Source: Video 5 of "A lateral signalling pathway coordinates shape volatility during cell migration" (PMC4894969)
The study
The authors work mainly with MDA-MB-231 human breast cancer cells, stimulated to migrate with active conditioned medium (ACM) from fibroblast L cells. They silence the planar cell polarity protein Prickle1 (Pk1) and other proteins with siRNA and examine cell shape, protrusions, the actin-myosin network, adhesions and movement.

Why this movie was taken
It is the control for a comparison with Pk1-silenced cells, which are in a separate movie. The cell received a non-targeting control siRNA, then a plasmid for paxillin-eGFP, and was treated with ACM. Paxillin is a structural component of focal adhesions, so the bright signal (white on black) reports adhesions. Cells were on fibronectin-coated glass and filmed by live TIRF microscopy, which shows only about the lowest 100 nm next to the glass; the rest of the cell is not labelled. Single panel. Filming began about 4 h after seeding and treatment; 61 frames, 30 s apart, about 30 min in all. No clock or scale bar is visible in the two frames checked.

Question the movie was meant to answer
Where are the focal adhesions in a control ACM-treated cell, and how, if at all, do their size, shape and position change over time?

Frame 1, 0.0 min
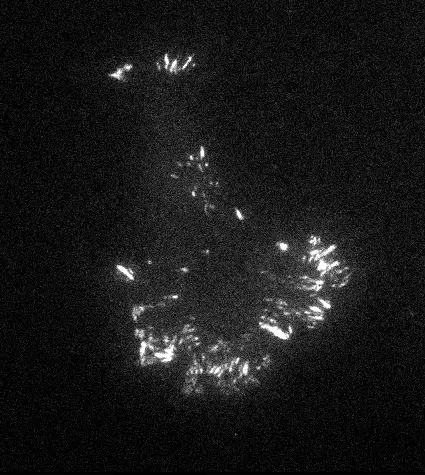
This breast cancer cell grips fibronectin through focal adhesions, where integrins bind the matrix outside and paxillin, with talin and vinculin, helps link them to actin inside. In migrating cells generally, small adhesions form beneath an advancing lamellipodium. Some then disassemble, while others elongate along actin bundles as myosin II pulls on them; adhesions at the rear must release for the body to follow. Prickle1 is thought to influence this turnover, so this control cell, with Prickle1 intact and ACM as the stimulus, sets the baseline for adhesion growth, sliding and loss.

The cell already looks polarised. Paxillin is concentrated in a broad peripheral arc, in streaks lying mostly across the margin, as expected if actin bundles pull them inward. Along part of the arc, fainter, finer paxillin lies outside the strong streaks, probably young adhesions under a thin protrusion. The central underside holds only scattered spots, so attachment is mainly peripheral. Opposite the arc, small adhesions and two distant clusters suggest a narrow, still-anchored tail, though with the cell outline unlabelled, the clusters could belong to a neighbour. The arc is therefore probably the front, but one frame cannot show direction or turnover.

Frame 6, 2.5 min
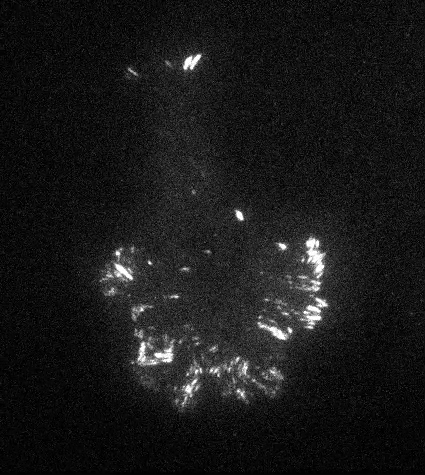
The cell is now extending its front in some places and releasing its rear. Along the edge opposite the tail, fresh paxillin assembles in small patches beyond the existing row of adhesions, some brightening into short streaks within about a minute. A second fan of fine adhesions appears around a lone mature streak on one flank. New integrin contacts are probably forming there under Rac- and Arp2/3-driven lamellipodia.

The arc is not all front, as I had implied: on the other flank the outermost adhesions vanish by about 1.5 min, while the thick streaks behind them hold their place, suggesting that a protrusion withdrew to firmer anchorage.

Toward the tail, the small adhesions fade steadily until almost none remain. Both distant clusters lose members, yet two streaks thicken, perhaps because they carry more load. A faint haze linking them to the body supports a single tail. Such selective loss argues against bleaching, though membrane lifting from the glass could contribute.

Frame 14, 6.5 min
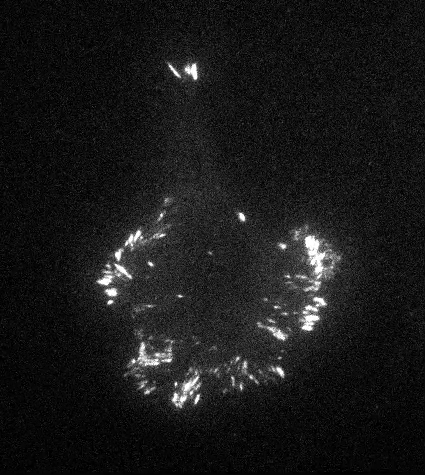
The cell is maturing young contacts into streak-like adhesions while its tail slims and slides. On the flank with the lone streak, diffuse paxillin at about 3 min resolves into short, bright streaks by 5 to 6 min, and assembly spreads along the margin toward the tail; the older streak barely moves. Probably a lamellipodium spreads sideways, and myosin-driven actin flow and bundling consolidate the contacts behind it, though paxillin itself does not report load. At the edge opposite the tail, some patches likewise condense into streaks while finer neighbours fade, so only some contacts mature.

On the other flank, fine paxillin reappears outside the thick streaks from about 6 min. The earlier withdrawal there was therefore temporary, and firm adhesions were still in place behind the renewed protrusion.

In the tail, the outlying cluster is lost by 4 min and the haze narrows. The bright pair turns and shifts toward the body, and a neighbouring streak strengthens from 4.5 min. This suggests contraction, with adhesions sliding by losing paxillin distally and gaining it proximally, rather than clean release.

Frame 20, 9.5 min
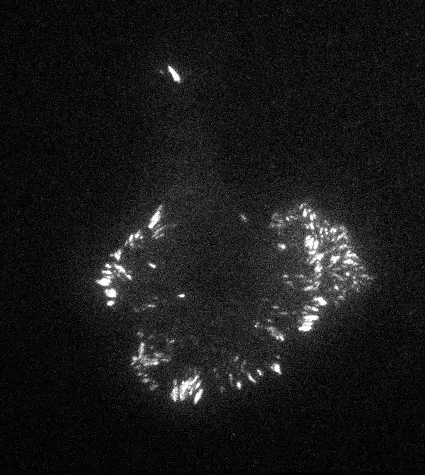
The cell now puts its main protrusive effort into the flank that had briefly withdrawn. Faint, diffuse paxillin spreads outward from the thick streaks there until about 8 min, then breaks up into many dots and short streaks by 9 to 9.5 min. Probably an Arp2/3-driven lamellipodium advances first, and integrin clusters recruit paxillin beneath it. The thick streaks stay where they were but dim and split, as if the new contacts were taking over some of their load. Adhesions at the edge opposite the tail condense or fade without advancing, so this flank is now the more active front.

In the tail, the bright pair fades from about 7 min and is gone by 9 min, so the sliding I described ended in disassembly. The neighbouring streak thickens and shifts slightly toward the body, probably inheriting the tension. A streak on the opposite flank, where the body meets the tail, also strengthens, aligned roughly toward the tail, consistent with pulling along that side.

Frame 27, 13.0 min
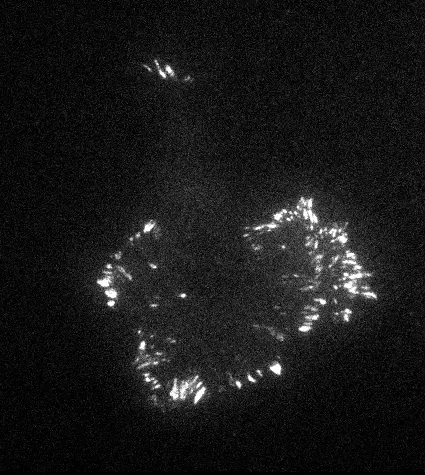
The cell is consolidating its newest protrusion, dismantling contacts on the opposite flank and spreading its tail anchorage. On the active flank, the crowd of paxillin dots resolves by about 12 min into fewer, longer streaks pointing outward at the margin, as the older streaks behind them thin and fade. Probably myosin-driven actin flow and bundling lengthen some contacts while others disassemble. Small adhesions also appear on the protrusion's side away from the tail from about 11 min, and on its tail-facing side a line of adhesions extends inward along the margin.

On the lone-streak flank, the row that had spread toward the tail loses about two-thirds of its area, and the lone streak itself dims, while the bright plaques outside it persist. The streak at the tail's base, at the row's end, loses its tail-directed end and shortens toward the body, so that sideways protrusion is probably withdrawing.

In the tail, a new streak assembles beside the lone one from about 10.5 min and another farther out at 12 min; only then does the original shorten. The anchorage spreads before the old contact weakens, perhaps through a small local protrusion. Along the edge opposite the tail, strong adhesions largely hold position.

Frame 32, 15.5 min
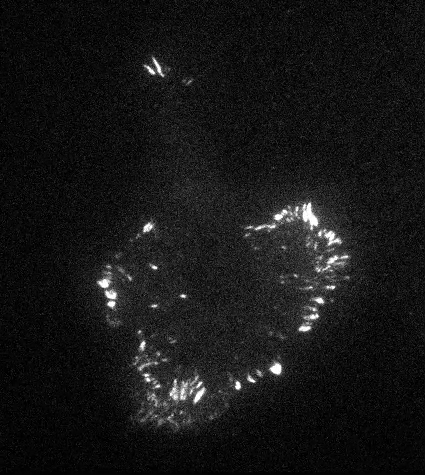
The cell is withdrawing the protrusion it had just built and starting a new one at the edge opposite the tail. On the formerly active flank, the small adhesions on the side away from the tail disappear by about 14.5 min. The outward-pointing streaks lose their outer ends, and the row retreats toward the body as it thins. Probably actomyosin pulls the margin in faster than these contacts can hold, so they slide and disassemble. The older, thick streaks on the side away from the tail stay put. What I called consolidation there was therefore short-lived: elongation did not guarantee stability.

Meanwhile, from about 13.5 min, diffuse paxillin spreads beyond the strong streaks opposite the tail, becoming a broad fringe of dots and short streaks by 15.5 min, probably beneath a new lamellipodium. On the lone-streak flank, a smaller faint patch forms at the end away from the tail, while the row toward the tail dwindles to a few faint dots; only the tail-base streak remains bright there.

In the tail, one thick streak fades by 15 min while two neighbours strengthen. One lengthens away from the body until 14 min, then loses some of its outer end, so anchorage is being redistributed rather than released.

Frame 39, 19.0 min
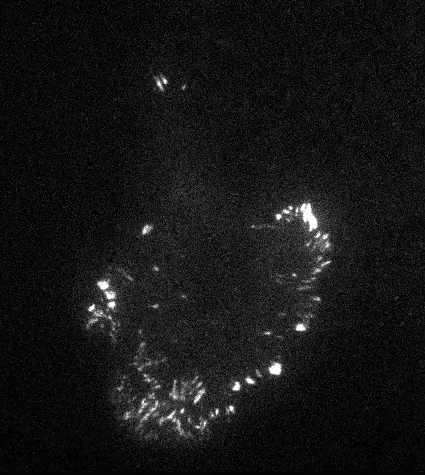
The cell is converting its new protrusion opposite the tail into streak-like adhesions while its formerly active flank keeps collapsing. Beyond the older streaks opposite the tail, the diffuse paxillin fringe widens and resolves by 18 to 19 min into many short, bright streaks, while the older streaks behind dim. On the lone-streak flank, the faint patch also becomes a small fan outside the thick adhesions, with one bright new contact by 19 min; the row toward the tail is now gone. Lamellipodia probably advance at both sites, and actomyosin then consolidates some of the contacts beneath.

On the retracting flank, the row moves inward and thins, and the inward-running line on its tail-facing side fades, so tension there is probably dropping. The older thick streaks that had held now dim as well, all but the one nearest the new front. That adhesion and the thick cluster at the tail-facing corner persist, so release remains selective.

In the tail, the streak pair shortens and shifts toward the body. One of the two, the one reaching farther out, is almost lost at 18 min, and by 18.5 to 19 min a new streak forms beside the survivor, a little nearer the body than the lost one. The anchorage therefore moves inward partly by replacement, not only by sliding.

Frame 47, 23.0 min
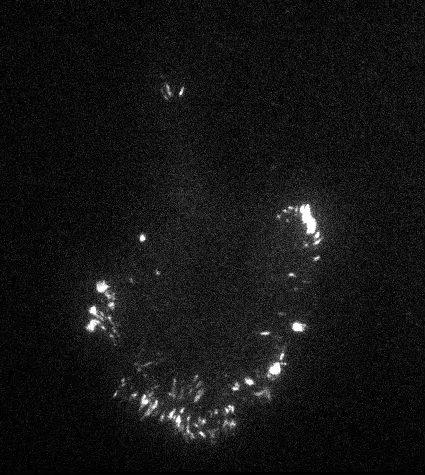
The cell is pruning its new front and shifting protrusion toward the large adhesions beside it, while its failed flank empties. Opposite the tail, the outermost fine adhesions and those nearest the lone-streak flank fade between about 20.5 and 23 min, leaving fewer, more distinct streaks. From about 21 min paxillin assembles in small spikes beside the largest adhesion, then by 22.5 min in a faint patch outside that row. A lamellipodium is probably spreading there; the older adhesions still hold their ground.

On the retracting flank, most of the thin row is lost by 23 min, but the tail-facing corner cluster becomes denser. Probably the withdrawing edge concentrates tension, and contacts, at its surviving anchors. The fan on the lone-streak flank condenses into bright plaques without advancing further.

The tail keeps moving inward: its pair shifts toward the body and dims as the neighbouring streak strengthens from about 22 min. The tail-base adhesion also slides bodyward and compacts into a spot.

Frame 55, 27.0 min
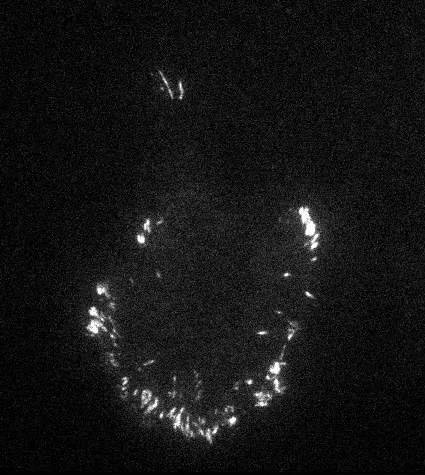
The cell is rebuilding a continuous front and re-extending its tail, so the inward tail movement was reversible. The outer tail streak dims sharply by 23.5 min and almost disappears by 24.5 to 25 min, whereas the inner one dips briefly and brightens again from 24.5 min. Both keep shifting bodyward until about 25 min, then lengthen away from the body from 25.5 to 26 min into long, thin adhesions. Probably a small protrusion forms there and new paxillin assembles along actin bundles. The compacted tail-base spot likewise stays put and gains neighbours on its tail-facing side from about 25 min.

Opposite the tail, the faint patch beside the large adhesions condenses into bright plaques, and small contacts fill the gap toward the lone-streak flank. Inner streaks thin while the outer row persists, with little net advance, which suggests load is passing outward.

On the failed flank, a large adhesion that had persisted dims from 24.5 min and breaks up, leaving a thin strand of paxillin along the margin toward its neighbour. Tension may be peeling it apart. One new streak nearby grows from about 24.5 min while sliding toward the body, so this flank can still form contacts, but its margin is still being drawn inward.

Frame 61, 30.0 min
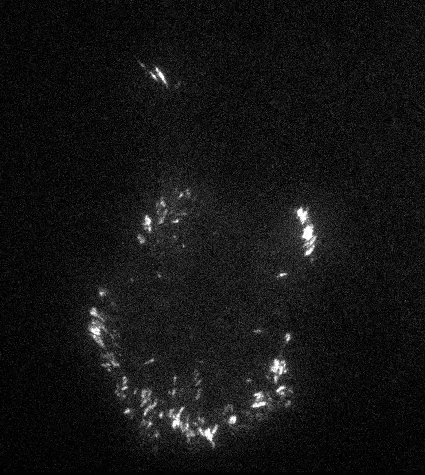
The cell is re-spreading around the base of its tail and re-anchoring the tail farther out, which supports renewed extension there. From about 27.5 min, more paxillin assembles beside the compacted tail-base adhesion, and by 30 min it forms a fan of small contacts reaching toward the tail, probably beneath a local lamellipodium, while the oldest spot dims. In the tail, the inner streak fades almost completely as the other thickens and loses its body-facing end, and thin new adhesions appear beside and beyond it, so the anchorage moves outward largely by replacement.

On the lone-streak flank, the oldest plaques, nearest the tail, lose more than half their area while the contacts nearer the front persist, so the flank's grip shifts toward the front.

On the failed flank, the lone new streak fades by about 29.5 min. The marginal strand thins and its tail-facing end compacts, yet the corner cluster persists, and small contacts form outside the adhesions nearer the front. Faint new patches also appear beyond the front row toward the lone-streak flank.

Over 30 min, this control cell continually builds, matures and dismantles adhesions, with protrusion shifting between sites; without a Pk1-silenced cell, Prickle1's contribution cannot be judged.

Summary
This breast cancer cell remodels its grip by building adhesions beneath probable protrusions, maturing some into streaks or plaques and dismantling others. At 0 min its adhesions form a peripheral arc, with separate clusters that probably anchor a tail. Small adhesions between body and tail disappear within about 2.5 min. By 6.5 min the lone-streak flank has gained a row of adhesions reaching toward the tail; that row dwindles from about 9 min and is gone by 18 min. The opposite flank withdraws briefly, protrudes again from about 6 min and carries many outward-pointing streaks by 13 min. From about 13.5 min that flank retracts, while diffuse paxillin spreads opposite the tail and resolves into short streaks by 19 min. By 23 min the failed flank keeps little beyond a dense corner cluster and a few isolated contacts. The tail anchorage moves inward until about 9.5 min, outward to 14 min, inward again until about 25 min, then outward, and a fan reforms at the tail base by 30 min. The body's adhesive footprint shifts: both flanks end about a seventh of the arc's starting width toward the lone-streak side, and the edge opposite the tail ends farther out. The tail's outer edge nearly returns to where it began, so the body repositions without lasting tail retraction.

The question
The movie answers this clearly for location and kind of change, and partly for speed. Adhesions lie mainly around the periphery, with few centrally and a separate group in the probable tail (0, 6.5 and 30 min). They change continually. Diffuse paxillin and dots become streaks or plaques (15.5 to 23 min), older inner streaks dim, flank adhesions retreat and disappear (15.5 to 23 min), and tail adhesions slide, shorten, lengthen or are replaced (throughout). On average about half of the adhesion area is still in place 5 min later, and only about 3 to 4% of the starting area coincides with adhesions at 30 min, so almost the whole pattern is replaced. In the companion Pk1-silenced movie, measured the same way, about a quarter coincides after 30 min, consistent with slower turnover, but that compares one cell with one cell. Some plaques stay nearly in place for many minutes. With no scale or cell outline, absolute sizes and speeds remain unknown. Diffuse paxillin under the body dims by roughly 40%, so bleaching or membrane lifting could contribute to slow losses, though not to the simultaneous gains. Paxillin brightness does not measure load: in another cell line, adhesion growth rate stayed constant when tension fell by 75% (PMC3726642).

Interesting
Protrusion switches site: the flank starts retracting as the new front spreads, around 13.5 to 15.5 min. The sites may compete for Rac, actin or membrane. The near-coincidence is clear, but which comes first is not resolved, and coupling is only suggestive. Test with membrane and Rac reporters, and local photoactivation of Rac at one site.

A few small central adhesions outlast many peripheral ones. One spot inward of the lone streak is traceable from 0 to 30 min, drifting slowly and smoothly toward the cell centre by about 7% of the arc's width; another, deeper one moves less and fades by about 22 min. The first could be becoming a fibrillar adhesion, or riding on contracting actin. The drift is clear, the identity unsure. Test with tensin and α5 integrin co-imaging and mild myosin II inhibition.

The corner cluster becomes denser as its neighbours vanish (its brightest core roughly doubles in area from 19 to 23 min) and persists to 30 min. It may reinforce as load concentrates there, although merging contacts could also explain it. Persistence is clear, mechanism is a guess. Test with traction microscopy, a vinculin tension sensor and laser cutting of attached actin bundles.

